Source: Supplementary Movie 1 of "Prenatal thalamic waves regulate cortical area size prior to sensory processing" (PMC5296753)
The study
The authors image calcium in acute brain slices from mouse embryos and newborns, and alter eye input or thalamic activity, to ask whether thalamic nuclei serving different senses influence one another and the cortex before sensory experience.

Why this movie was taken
It is part of the basic description of spontaneous calcium activity in control tissue. It shows an acute oblique slice (300–350 µm thick) from an E16.5 control embryo, loaded with the calcium dye Cal520; no drug is mentioned. Exact strain is not stated for this movie. Pseudocolour codes the change in dye fluorescence, which reports calcium; no colour key is given. Single panel, camera-based fluorescence imaging. Labels mark the dLGN (visual thalamic nucleus, dashed outline) and the VPM (somatosensory thalamic nucleus, no outline). Frames are 250 ms apart, about 7 s in real time. No clock or scale bar is visible.

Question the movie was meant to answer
How is spontaneous calcium activity distributed in space and time across the dLGN and VPM, and is activity in the two nuclei related?

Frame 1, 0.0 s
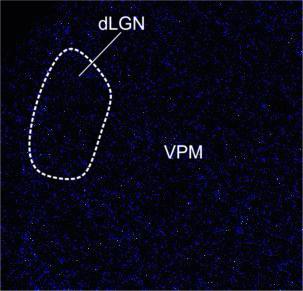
The slice holds two neighbouring sensory relay nuclei of the embryonic thalamus: the dLGN, which will carry retinal signals to visual cortex, and the VPM, which will carry whisker signals to somatosensory cortex. At E16.5 their young glutamatergic neurons are already sending axons toward the cortex, but the whiskers and eyes cannot yet provide mature sensory drive, and slicing has cut the tissue off from both. Any activity here must therefore arise within the slice, probably from intrinsically excitable neurons coupled to their neighbours. In other developing circuits, gap junctions, immature synapses and depolarizing GABA can recruit such cells together; depolarization opens voltage-gated calcium channels, and Cal520 fluorescence rises as calcium enters. The dye reports this calcium rather than individual spikes, and probably loads glia or progenitors as well as neurons. The movie asks whether each nucleus fires alone or whether activity crosses the border between them.

At this moment both nuclei are at rest. Cal520 shows only scattered, faint speckle close to the noise level, with no cluster of cells raised together in the dLGN, the VPM or at their shared border. Low fluorescence change means calcium is near baseline, not that cells are absent or unhealthy; a few isolated cells could be active below detection.

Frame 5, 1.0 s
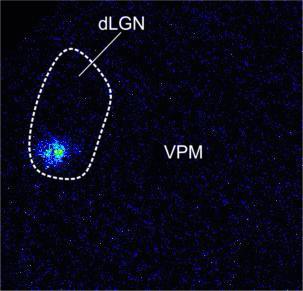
A group of neighbouring cells in the dLGN has just become active, starting a spontaneous event inside the visual nucleus. Cal520 stays at baseline until 0.7 s, then rises within one 250 ms frame in a compact patch near one end of the dLGN, on the side away from the VPM. So fast a rise across many cell widths suggests electrical excitation: probably one or a few cells depolarized first and recruited neighbours through gap junctions or immature synapses, opening voltage-gated calcium channels together. Calcium waves carried by glia or diffusing messengers usually build more slowly, though the movie cannot identify the cell type.

Calcium is highest at the patch centre and falls off outward, as expected if the centre fired first or has more active cells; light scatter in the thick slice also widens the halo. The rest of the dLGN and the VPM remain quiet, so this is a local start rather than a shared drive reaching both nuclei at once.

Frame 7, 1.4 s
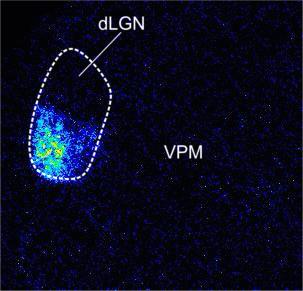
The dLGN event has become a spreading wave, as active cells recruit neighbours that were quiet a moment ago. Over two successive frames, raised Cal520 signal expands from the starting patch to fill a little under half the nucleus. Calcium at the origin rises further while new territory joins, so the active region is growing rather than a compact pulse moving away. In the latest frame the centre's gain has slowed to about a third of that of the outer flanks, so scattered light from a brightening centre cannot explain the spread.

Recruitment is uneven. Cells along the nucleus's outer side respond strongly and carry the front toward its quiet far end, whereas cells on the VPM-facing side join more weakly, probably because fewer are active or their coupling or excitability is lower. This stepwise advance fits local relay through gap junctions or immature synapses, though the movie cannot separate them. The signal has reached the dLGN edge with only a faint fringe beyond it, and the VPM remains at baseline.

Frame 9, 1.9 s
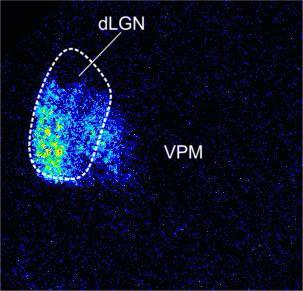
The wave has crossed the dLGN border and is recruiting cells on the VPM side, so the edge of the visual nucleus does not stop this event. Calcium rises just outside the outline by 1.7 s, then strengthens and extends further by 1.9 s. Some of these outside cells reach higher Cal520 signal than the dLGN tissue between them and the origin, so they are probably active themselves rather than lit by scattered light. Because the flank joins in sequence, relay from dLGN neighbours fits better than a drive reaching both nuclei at once. With the VPM not outlined, these cells could lie in its margin or in border tissue; the area around its label remains quiet.

Within the dLGN, the front also nears the far end, whose tip is still at baseline, while the origin stays high, as expected if calcium entry or slow clearance outlasts the front's passage. The VPM-facing cells have since brightened, so their earlier weakness partly reflected later recruitment.

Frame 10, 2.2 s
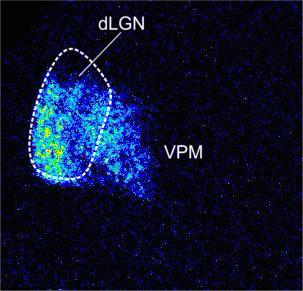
The wave is now advancing through tissue on the VPM side, where newly active cells appear to recruit the next ones in turn. In one frame, raised Cal520 signal reaches close to the VPM label along a broad front, while cells just outside the dLGN that had only begun to respond brighten to match or exceed the dLGN's inner flank. A front that renews its strength this far from the origin argues further against scattered light or a messenger diluting as it diffuses, and fits regenerative excitation passed between neighbours. The active territory now probably includes VPM cells, although that nucleus has no outline.

Spread is uneven: the front moves farther toward the VPM than toward the dLGN's far tip, which stays near baseline. Cells there may be less excitable, more weakly coupled or poorly dye-loaded. The origin's calcium holds roughly steady, so early and late recruits are now active together across both sides of the border.

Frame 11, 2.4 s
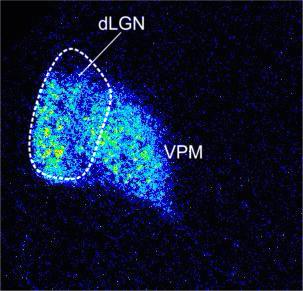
The VPM side has become as much a part of the wave as the dLGN: cells there are raising their own calcium strongly while the front keeps recruiting beyond them. In one frame, Cal520 signal across the tissue between the dLGN border and the VPM label climbs close to the level of the dLGN's outer flank, with small brighter spots that are probably single cells or tight clusters. Meanwhile the outer dLGN holds or dims slightly, so the gain comes from local calcium entry, not light spreading from the origin.

The front reaches the VPM label and extends past it as a narrowing tongue, yet the active territory's lower edge barely moves. The dLGN's far tip also stays quiet. Excitation therefore seems to follow a preferred path, perhaps because coupled, excitable thalamic neurons end at that lower edge, although uneven dye loading could contribute. The two nuclei are now active together, with the dLGN leading in this event.

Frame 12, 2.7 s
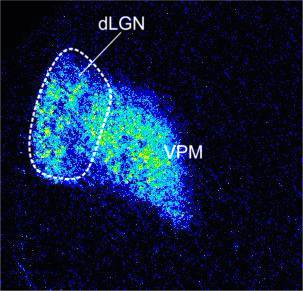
The wave's strongest activity has shifted from the dLGN, where it began, to the VPM side, whose cells are still raising calcium as the origin starts to recover. Cal520 signal climbs across the tissue beside the VPM label and peaks in clusters there, far from the first patch, while the brightest spots at the origin fade. Falling calcium there probably means that firing has eased and channels are closing, so pumps and buffers now outpace entry. A late peak this far away supports cells regenerating excitation locally.

The front and its narrow tongue keep nearly the pace of the previous frame, enlarging the active territory outside the dLGN by about a third. More than half of the added signal there still comes from already recruited cells, perhaps firing repeatedly, or from calcium and dye signal still building. Inside the dLGN, the VPM-facing flank brightens and signal enters the far tip. The tip's earlier silence was therefore at least partly late recruitment, though its weak response still allows lower excitability or dye loading. The lower edge still holds.

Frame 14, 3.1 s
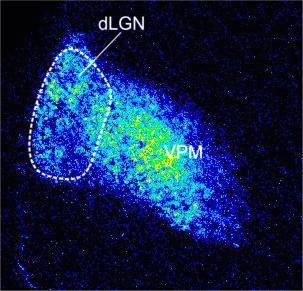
The wave is now passing through the VPM as a moving zone of activity, with dLGN cells recovering behind it while cells ahead are still being recruited. Cal520 signal in the VPM core peaks at 2.9 s and is already slightly lower by 3.1 s, so calcium removal there has begun to outpace entry. The front leaps past the VPM label in the first frame, the largest single gain in territory of the event, then almost stops. The tongue's cells brighten into distinct clusters, so they are probably firing themselves. The fainter, broad fringe beyond keeps brightening while the core dims, so it is unlikely to be light scattered from the core; sparse recruitment there fits better.

In the dLGN, calcium falls furthest around the origin, while later-recruited cells toward the far tip stay raised. This first-in, first-out order fits each region running its own transient after being triggered. The tip itself now responds clearly, with faint activity just past the outline, which weakens the idea that its cells are poorly excitable or poorly loaded: they mostly joined late. The lower edge still holds.

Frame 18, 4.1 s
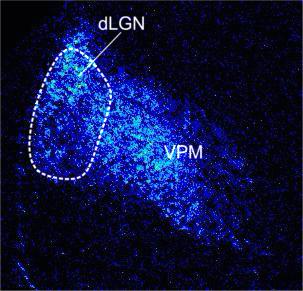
The wave has stopped growing and the VPM is now recovering, as its cells clear calcium faster than it enters. Cal520 signal in the VPM core falls in every frame, to about two-fifths of its peak by 4.1 s. This decline is slower than the rise, as expected if firing has eased and pumps and dye-bound calcium set the pace. Firing may end through channel inactivation or calcium-activated potassium currents, though neither is tested here.

After a slight outward creep by 3.4 s, no substantial new VPM territory joins. The tongue fades alongside the core, and VPM tissue beside the dLGN, recruited before the core, halves slightly later, so first-in, first-out order is less strict here. The outer fringe peaks at 3.4 s, when the core has already dimmed by about a third, and some of its faint spots keep their places. Both favour sparse recruitment over scattered light.

In the dLGN, the late-joining far tip peaks at 3.4 s, followed by cells just past it; both stay raised while the origin has fallen to about a quarter of its peak. The wave's two arms thus recover on different schedules, suggesting local control of each transient.

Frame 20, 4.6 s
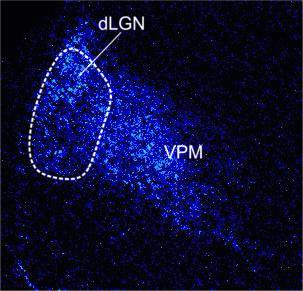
Both nuclei are now recovering together, with their cells clearing calcium and nothing restarting the wave. In the VPM, Cal520 signal falls in both successive frames and its bright clusters shrink to scattered, dimmer spots. The dLGN's far tip and the cells just past it, which had held their calcium longer, now decline faster too. The difference in recovery between the two arms is therefore narrowing, as expected for a delay set mainly by late recruitment.

The VPM dims broadly, as expected if each cell clears its own calcium, probably through pumps and sodium–calcium exchange. The origin stays quiet beside cells with residual calcium. Those cells have probably stopped firing, so they may no longer excite their neighbours; a refractory period after the wave could also prevent re-entry, but one event cannot show this.

The fringe beyond the VPM has nearly faded, falling somewhat further from its own peak than the core has. Its weak, late transients therefore end early, consistent with brief firing in sparse cells.

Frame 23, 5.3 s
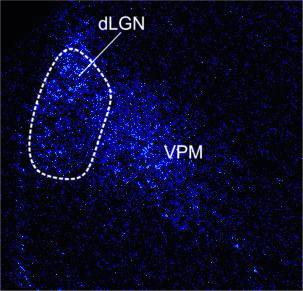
Both nuclei are approaching rest, with their cells still clearing the calcium left by this single wave. After holding almost level at 4.8 s, Cal520 signal falls through the VPM, including its brightest clusters, leaving a faint haze with a few brighter points near the label. The dLGN's far-tip cells dim as well but stay above the origin, so their late recruitment still shows. No patch brightens in either nucleus, which argues against renewed network firing, though sparse spikes could go undetected.

The haze fades largely in place and keeps much of the wave's outline, including its lower edge. This fits local clearance by pumps and exchangers, with dye binding probably slowing the apparent decline, rather than calcium diffusing outward between cells.

Beyond the faded tongue, two tiny spots stand out well above the dark tissue around them. They lose much less signal than the tongue does over the same frames, so they do not look like ordinary residual calcium from the wave, and their source is unclear.

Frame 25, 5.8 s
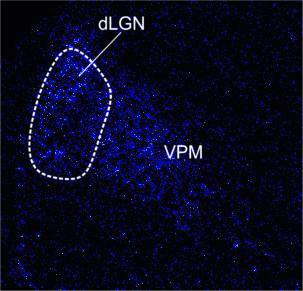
Both nuclei have come closer to resting calcium, with no sign of a second wave. Cal520 signal falls over both frames in the VPM, where the continuous haze breaks into scattered faint points and the old tongue is nearly lost. This is probably the tail of each cell's clearance by pumps and exchangers, slowed by calcium leaving the dye. A few points near the dLGN origin vary no more than the frame-to-frame flicker, so they do not show a restart.

The dLGN's far-tip cells now stand out at least as clearly as the VPM, although the two lose a similar fraction of their signal over these frames. The tip peaked about half a second after the VPM core, and that delay explains most of why it retains a larger share of its own peak. Slightly slower clearance could account for the rest.

Two tiny spots beyond the tongue hold their positions and barely fade. Neither was present before the wave, so they are not simply permanent bright points: they could be isolated cells holding raised calcium, or bright material shifted slightly by tissue movement.

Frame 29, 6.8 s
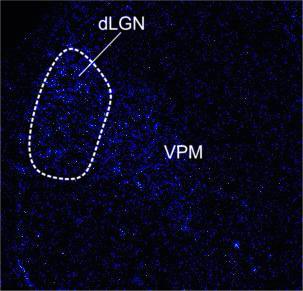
Both nuclei have almost returned to resting calcium, completing one shared cycle of recruitment and recovery. Over the last second, Cal520 signal in the VPM thins to sparse points barely above the surrounding tissue. The dLGN's far-tip cells, and those just past the outline, also fade but remain slightly raised. Their continued decline gives no sign of ongoing firing and fits late recruitment with perhaps slightly slower clearance. Small brightenings in either nucleus stay within the flicker, so no new event starts.

The small spots beyond the old tongue persist, one still distinct and undimmed, so those sources do not follow the wave's decay; they could be cells with sustained calcium or bright structures displaced slightly during the event.

In this event, activity began in the dLGN, crossed to the VPM side within about a second and then cleared over several. That shows related activity without mature sensory drive, probably through local relay. One event cannot show whether the VPM can also lead, how often waves cross, or which coupling carries them.

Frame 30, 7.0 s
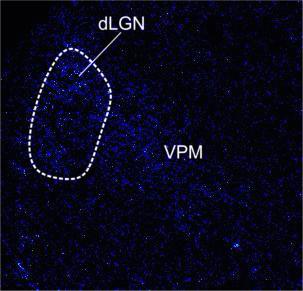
Neither nucleus changes beyond flicker in this last interval: both stay close to resting calcium, and no new event begins. A faint Cal520 excess remains in the dLGN's far tip and, more weakly, in the VPM tissue between the dLGN border and the label, so the wave's territory is still just distinguishable from its quieter surroundings. This is probably the slow end of calcium clearance and dye unbinding.

In the VPM, the individual bright points mostly differ from those at 6.8 s. They are therefore largely noise on a weak residual signal, and should not be read as particular cells still active. In the dLGN the fine pattern partly repeats, both at the far tip and near the origin, so some of the same cells or clusters there probably still hold a little calcium or dye signal.

Beyond the old tongue, both spots hold their places, the weaker one changing no more than its earlier flicker. The stronger could be a cell with steadily raised calcium or a bright structure that shifted during the event. The quiet after the wave fits refractoriness or simply the lack of a new trigger, and the movie ends too soon to tell them apart.

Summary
Immature thalamic neurons in this slice generate network activity without input from the eye or whiskers, probably through intrinsic excitability and excitation passed between neighbours; prenatal thalamic waves that cross prospective nuclei are described as depending on gap junctions [PMC7619050]. Cal520 reports the resulting calcium rise. Both nuclei are quiet until 0.7 s; by 1.0 s a cell cluster at one end of the dLGN is active. Recruitment fills a little under half the nucleus by 1.4 s and crosses its outline by 1.7–1.9 s. New cells then regenerate the wave, which reaches the VPM label by 2.4 s. The VPM core peaks at 2.9 s, as the origin recovers and the dLGN's far tip finally joins. Growth ends by about 3.4 s, when the tip and the VPM's outer fringe peak. Calcium then declines largely in place, consistent with clearance by each cell, and is near baseline at 7.0 s, with no second event. Excitation and recovery are therefore local and staggered, yet the two nuclei share one event. The movie identifies neither the cell type nor the coupling.

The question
The movie answers partly. Within this event, activity in the two nuclei is clearly related: it starts locally in the dLGN (1.0 s), crosses the border in sequence (1.9 s), and occupies both nuclei with its peak in the VPM core (2.9 s). Both recover over the following seconds (5.3–7.0 s). In space, it is a continuous, directional wave rather than separate or simultaneous activation. The ordering favours relay across the border, but a deeper or unseen pathway with graded delays is not excluded. The VPM has no outline, so its exact entry time is uncertain. One wave cannot show frequency or typical origin. A companion control movie, apparently of the same slice, shows a wave starting in the VPM and invading the dLGN, so either nucleus can lead.

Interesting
1. The wave stops along a sharp lower edge from 2.4 s onward, yet fades gradually on its opposite side. The VPM-led companion wave stops at the same edge, and in another slice the authors trace a border in the matching place, so it probably marks where coupled thalamic neurons end. Confidence is moderate to high, although dye loading or slice depth could contribute. Nuclear markers, dye-loading controls and stimulation beside the edge would test it.

2. The VPM-facing flank of the dLGN peaks late, with the neighbouring VPM, while the dLGN's middle is dimmer (3.1 s). In the VPM-led companion wave this flank joins with the VPM, and the front then slows for about half a second before the outer dLGN fires. The flank thus follows the VPM whichever way the wave runs, which favours a functional border inside the outline over return excitation alone. Confidence is moderate. Marker staining, and silencing the VPM during dLGN-led waves, would test this.

3. The dLGN's far tip joins last and stays raised, together with cells just past the outline (3.1–7.0 s). It is also last in the VPM-led companion wave. Its later peak explains most of the persistence; slightly slower clearance or a different cell population could add the rest. The late joining is clear, but its cause is uncertain. Faster imaging with patch recordings and cell-type-specific GCaMP would separate low coupling from slow clearance.

